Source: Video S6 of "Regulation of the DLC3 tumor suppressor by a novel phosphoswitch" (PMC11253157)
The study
The authors examine how DLC3, which switches off Rho GTPases, is targeted within cultured human MCF7 breast cancer cells, and whether it has a role in Rho signalling during cell division.

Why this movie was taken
It is the control for DLC3 depletion experiments. MCF7 cells stably expressing GFP-AHPH were transfected with non-targeting control siRNA and, after 72 h, stained with SPY650-FastAct and filmed live on a spinning disk microscope (63x oil objective). One representative division event is shown. Left panel, labelled GFP: GFP-AHPH, an anillin-derived biosensor that marks active (GTP-bound) Rho; it also responds to RhoB and RhoC. Right panel, labelled Actin: SPY650-FastAct, marking actin in the same field. Both panels are greyscale. The printed clock is hh:mm and runs from 00:00 to 01:05 over 14 frames, so about 5 min per frame if evenly spaced. Scale bar 10 µm. Neighbouring cells are also in view.

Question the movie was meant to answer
Where is the active Rho signal in a control cell during division, how does it change over time, and how does it relate to actin?

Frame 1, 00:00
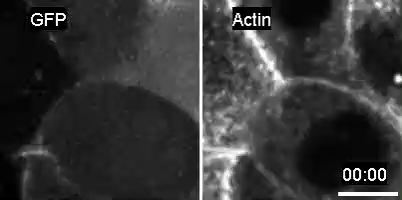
The dividing MCF7 cell remodels its actin cortex through Rho, a membrane-anchored switch turned on by GEFs and off by GAPs such as DLC3. In other animal cells, Rho activity helps stiffen the rounding mitotic cortex. After anaphase onset, spindle signals activate the GEF Ect2 at the equator, where Rho-GTP drives formin-based actin assembly and myosin II contraction, closing the furrow. GFP-AHPH binds active Rho, so its shift from cytosol to membrane is the readout. With DLC3 present, this control sets the normal pattern.

The large cell with a smoothly curved border is probably the one about to divide. It has no active Rho zone yet: GFP-AHPH is diffuse, with only a faint rim, while actin forms a thin, continuous cortex along its border with the neighbours above. Actin is excluded from a broad interior region, either nucleus or spindle area. The probe shows no matching boundary there, which would fit nuclear envelope breakdown but does not prove it, since the probe may also enter nuclei.

AHPH is concentrated at the contact with a small neighbour, where actin is also dense, suggesting junctional Rho activity. Neighbours differ in cytosolic probe level, probably from unequal expression, so enrichment must be judged within each cell.

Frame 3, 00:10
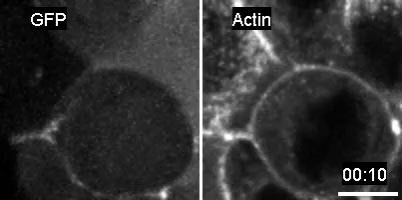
The cell is rounding for mitosis, drawing in its sides and assembling an even cortical shell. Its outline shrinks from a broad oval to a near circle. Actin along the left side, barely defined at first, becomes a distinct line by 00:05 and part of a continuous thin ring by 00:10. In other mitotic cells, Ect2-RhoA signalling builds this actomyosin cortex, whose tension works with rising internal pressure to round the cell and make space for the spindle.

The actin-poor interior loses its smooth, round edge and becomes irregular, which strengthens the case for nuclear envelope breakdown, although a change in focal plane could contribute.

AHPH remains mostly cytosolic, with no equatorial zone, as expected before anaphase. It is enriched along the lower border and at corners shared with neighbours, but barely along the upper cortex despite actin there. Active Rho at these contacts is probably junctional, and could belong to either cell. Cortical Rho activity elsewhere may be too weak for the probe to reveal.

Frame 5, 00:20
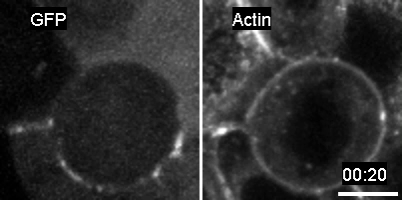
The cell completes most of its rounding and holds a near-spherical shape, probably in prometaphase or metaphase. Its actin cortex stays thin and continuous, and the actin-poor interior contracts into a more central, compact oval, which fits a spindle and chromosomes displacing actin, although neither is labelled. The cell neither elongates nor indents, so nothing suggests anaphase yet.

Active Rho instead becomes more concentrated at contacts. AHPH along the lower border breaks into discrete patches, and the contact on the lower right brightens markedly, mostly after 00:15, while the upper cortex remains almost free of probe. These patches lie on shared borders and do not form a paired equatorial zone. Rounding may pull on the junctions and raise Rho activity there, in either the mitotic cell or its neighbours.

Actin does not rise in step: its brightest spot on the right cortex lies above the AHPH patch and fades. Local Rho activity and actin density are therefore only loosely matched here.

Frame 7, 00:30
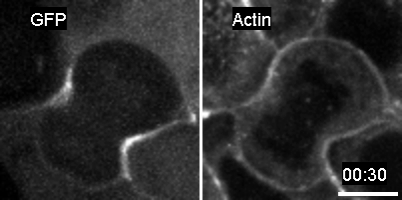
The cell has entered anaphase and begun cytokinesis: a Rho zone now marks its equator, and the furrow is closing. It is still round at 00:25, but five minutes later it is elongated and pinched on both flanks, its waist down from about 21 to 12-13 µm. The actin-poor interior stretches along the same axis into two lobes, as expected if chromosomes are separating.

AHPH is now strong at both indentations, including the upper-left flank, where it was almost absent, while the poles stay nearly free of probe and the lower-border patches fade. Spindle-guided Ect2 probably drives this shift. Actin follows only modestly at the furrow and still covers the poles, so active Rho marks the division plane more sharply than actin.

A neighbour fills the lower-right furrow, and the AHPH there runs along the shared contact, so some could be the neighbour's own Rho response to being pulled inward. The bright contact vertex peaks at 00:25, then weakens.

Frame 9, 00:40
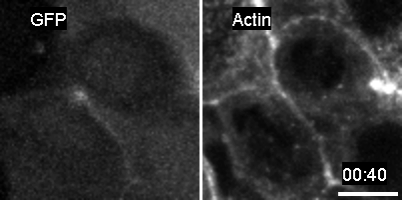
The cell has completed most of its furrow ingression and is moving into telophase, drawing its equatorial Rho zone down to one site. By 00:35 it is two rounded daughters joined at a narrow site, where AHPH converges into a bright streak about 5 µm long and remains weakly along the flanks facing the wedged-in neighbour. Five minutes later AHPH in this plane is a dimmer spot about 2 µm long, still nearly four times the cytoplasmic level, with a faint line along the border. Loss of Ect2 activation and GAP activity could both contribute, as could a small focal shift. The spot may mark the bridge region or a new junction; neither it nor abscission is resolved.

Actin remains along the daughters' border as AHPH falls. Intense actin clusters also build where the upper daughter's right margin meets its neighbours. Most have no matching AHPH, apart from a modest rise at their outer edge, so Rac-Arp2/3-driven respreading and junction building are both possible, and the neighbours may contribute.

The upper daughter's actin-poor interior becomes smooth and round, and AHPH over it reaches about 1.3 times the surrounding cytoplasm, above the slight 1.15-fold contrast before anaphase. Its sister is at about 1.1. This fits nuclear reassembly, with some probe entering the nucleus of the upper daughter first.

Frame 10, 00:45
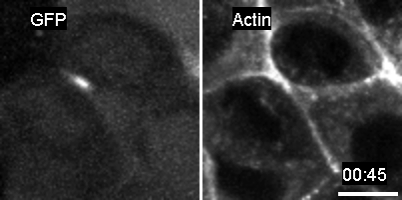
The daughters now hold active Rho in a compact zone where they meet, while losing it along the flank. AHPH sharpens from a dim spot into a bright streak with a core roughly 3 µm long, and the faint line along the lower daughter's contact with the wedged-in neighbour is nearly gone, although actin persists there. The Rho zone either rebounds or was partly out of focus at 00:40, since actin also sharpens across the field.

The streak overlaps dense actin and runs along the daughters' interface rather than across it. That fits a residual contractile ring seen edge-on, or Rho at a new daughter-daughter junction; a midbody is possible but not resolved.

Active Rho also rises at a second site, the vertex where the upper daughter's right margin meets several cells. AHPH there reaches about 1.7 times the cytoplasm of the bright neighbour beside it, over the densest actin. That favours junctional reinforcement over respreading alone, though any of the cells could supply the Rho. The upper daughter also has a distinct actin border facing the wedged-in neighbour.

AHPH over the lower daughter's actin-poor interior rises to about 1.4 times its cytoplasm, joining its sister at about 1.3, which supports nuclear reassembly in both.

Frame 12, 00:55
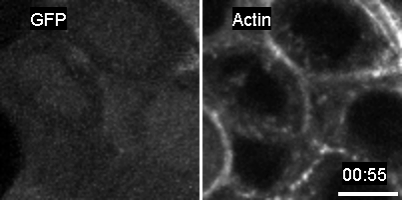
The daughters have lost their bright active-Rho streak and are entering interphase as neighbours, but a weak signal stays at their interface. By 00:50 AHPH falls to a faint band lying over the interface actin, and it holds to 00:55 at nearly twice the daughters' cytoplasmic level. The band may be residual or junctional Rho, or a thin overlap of the wedged-in neighbour, whose cytosol is only slightly dimmer. RhoGAP activity and loss of Ect2 activation probably lower Rho, and DLC3 could contribute, but this control alone cannot show that. Because the signal was dim at 00:40, bright at 00:45 and dim again, focal drift or a brief pulse remains possible.

Actin persists after Rho falls. The dense wedge between the daughters thins into a longer, narrower border with one or two brighter spots, consistent with a contractile remnant giving way to a maturing junction. No midbody or abscission is resolved.

The lower daughter's border with the wedged-in neighbour bends from a straight line into a curve while the cell below moves up beneath it, so cell repacking may shape this border along with any fall in furrow tension. AHPH stays higher over both actin-poor interiors. By 00:55 a short AHPH segment, about twice the nearby cytoplasm, also marks the outer end of the upper daughter's contact with that neighbour.

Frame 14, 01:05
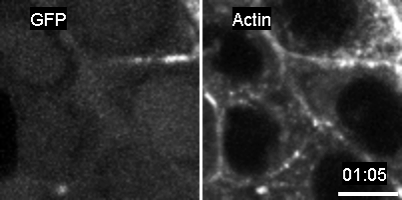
Strong Rho activity now spreads along a junction away from the division plane: the upper daughter's contact with the wedged-in neighbour. At 01:00 AHPH there is only a short segment near the outer vertex, about twice the nearby cytoplasm. By 01:05 it is a bright, uneven line 12-13 µm long that reaches about five times that level, with actin clusters along the same border. Rho-driven actomyosin assembly may be tensing this junction as the cells repack, and either cell could supply the active Rho. Sharper focus may exaggerate the rise. The daughters' own interface keeps only its weak AHPH band along clear actin, and the compact streak seen at 00:45 has not returned, so its loss now looks lasting.

The three-cell vertex has moved about 5 µm toward the former upper-left furrow since 00:55, and the lower daughter's actin-poor interior has shifted about 8 µm the same way. The lower daughter's contact with the neighbour shortens as the cell below spreads up, and the straight border beyond it probably belongs largely to that lower cell. The neighbours are therefore taking over space beside the lower daughter as it moves.

A spot of AHPH and actin also appears among the lower neighbours, too far away to be assigned to a midbody. Abscission remains unresolved.

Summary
Rho-GTP drives formin-based actin assembly and myosin II contraction. GEFs switch Rho on where force is needed, and GAPs such as DLC3 switch it off. From 00:00 to 00:20 the MCF7 cell rounds inside a thin, continuous actin cortex. AHPH stays mostly cytosolic, with patches only at contacts with neighbours. Loss of the smooth edge of the actin-poor interior fits nuclear envelope breakdown. By 00:30, active Rho lies at both flanks of the equator while the cell elongates and its waist narrows to about 12 µm, probably under spindle-guided Ect2 control. By 00:35 the furrow has narrowed to a small site where AHPH converges. The signal is dimmer at 00:40, a compact streak at 00:45 and only a weak band from 00:50, while actin remains along the daughters' border. AHPH rises over the upper daughter's smooth interior by 00:40 and over the lower daughter's by 00:45, suggesting nuclear reassembly. AHPH also rises at the upper daughter's right-hand vertex at 00:45, marks the outer end of its contact with the wedged-in neighbour at 00:55, and fills much of that contact at 01:05. Abscission is not resolved.

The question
The movie answers the question partly. Active Rho moves from contact patches (00:20) to the paired equatorial zone (00:30), converges as the furrow closes (00:35), and ends as a compact streak between the daughters (00:45) that falls by 00:50 to a weak band at nearly twice the daughters' cytoplasm. Actin is broader and longer-lasting: it covers the whole cortex before anaphase, including places almost free of AHPH, rises only modestly at the furrow, and stays clear after the strong Rho signal is lost. Rho therefore marks the division plane more sharply than actin does, although the two coincide at the late vertex and junction. Focal changes, 5 min sampling and shared membranes limit the timing and ownership of the signals. The upper-left furrow zone faces a neighbour almost without probe, so it is probably the dividing cell's own. One control cell cannot show what DLC3 contributes.

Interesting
1. Rho patches brighten at contacts during rounding (00:15–00:25), while the upper cortex stays almost bare. AHPH also marks the adherens junctions of Caco-2 epithelial cells (PMC5629210), so junctions may strengthen under rounding tension. The pattern is clear, but the cell responsible is not. Mosaic probe expression with an E-cadherin marker, or α-catenin depletion, would test this.

2. A neighbour wedges into the furrow, with AHPH along the shared contact (00:30–00:40), and later separates much of the two daughters. It may respond to being pulled with its own Rho activity, and so help set the new contacts. I am moderately sure of the wedging but unsure of the response. Labelling only the neighbour, or cutting the furrow by laser, would test it.

3. AHPH between the daughters dims, sharpens and falls to a weak band (00:40–00:50), while a vertex and then a junction beside the upper daughter gain it (00:45–01:05). This could reflect brief Rho pulses during ring disassembly and junction repacking, or focal drift; my confidence is low. The weak band could also be a thin overlap of the neighbour. Fast z-stacks with anillin, a midbody marker and a Rho-binding-dead AHPH control would separate these.

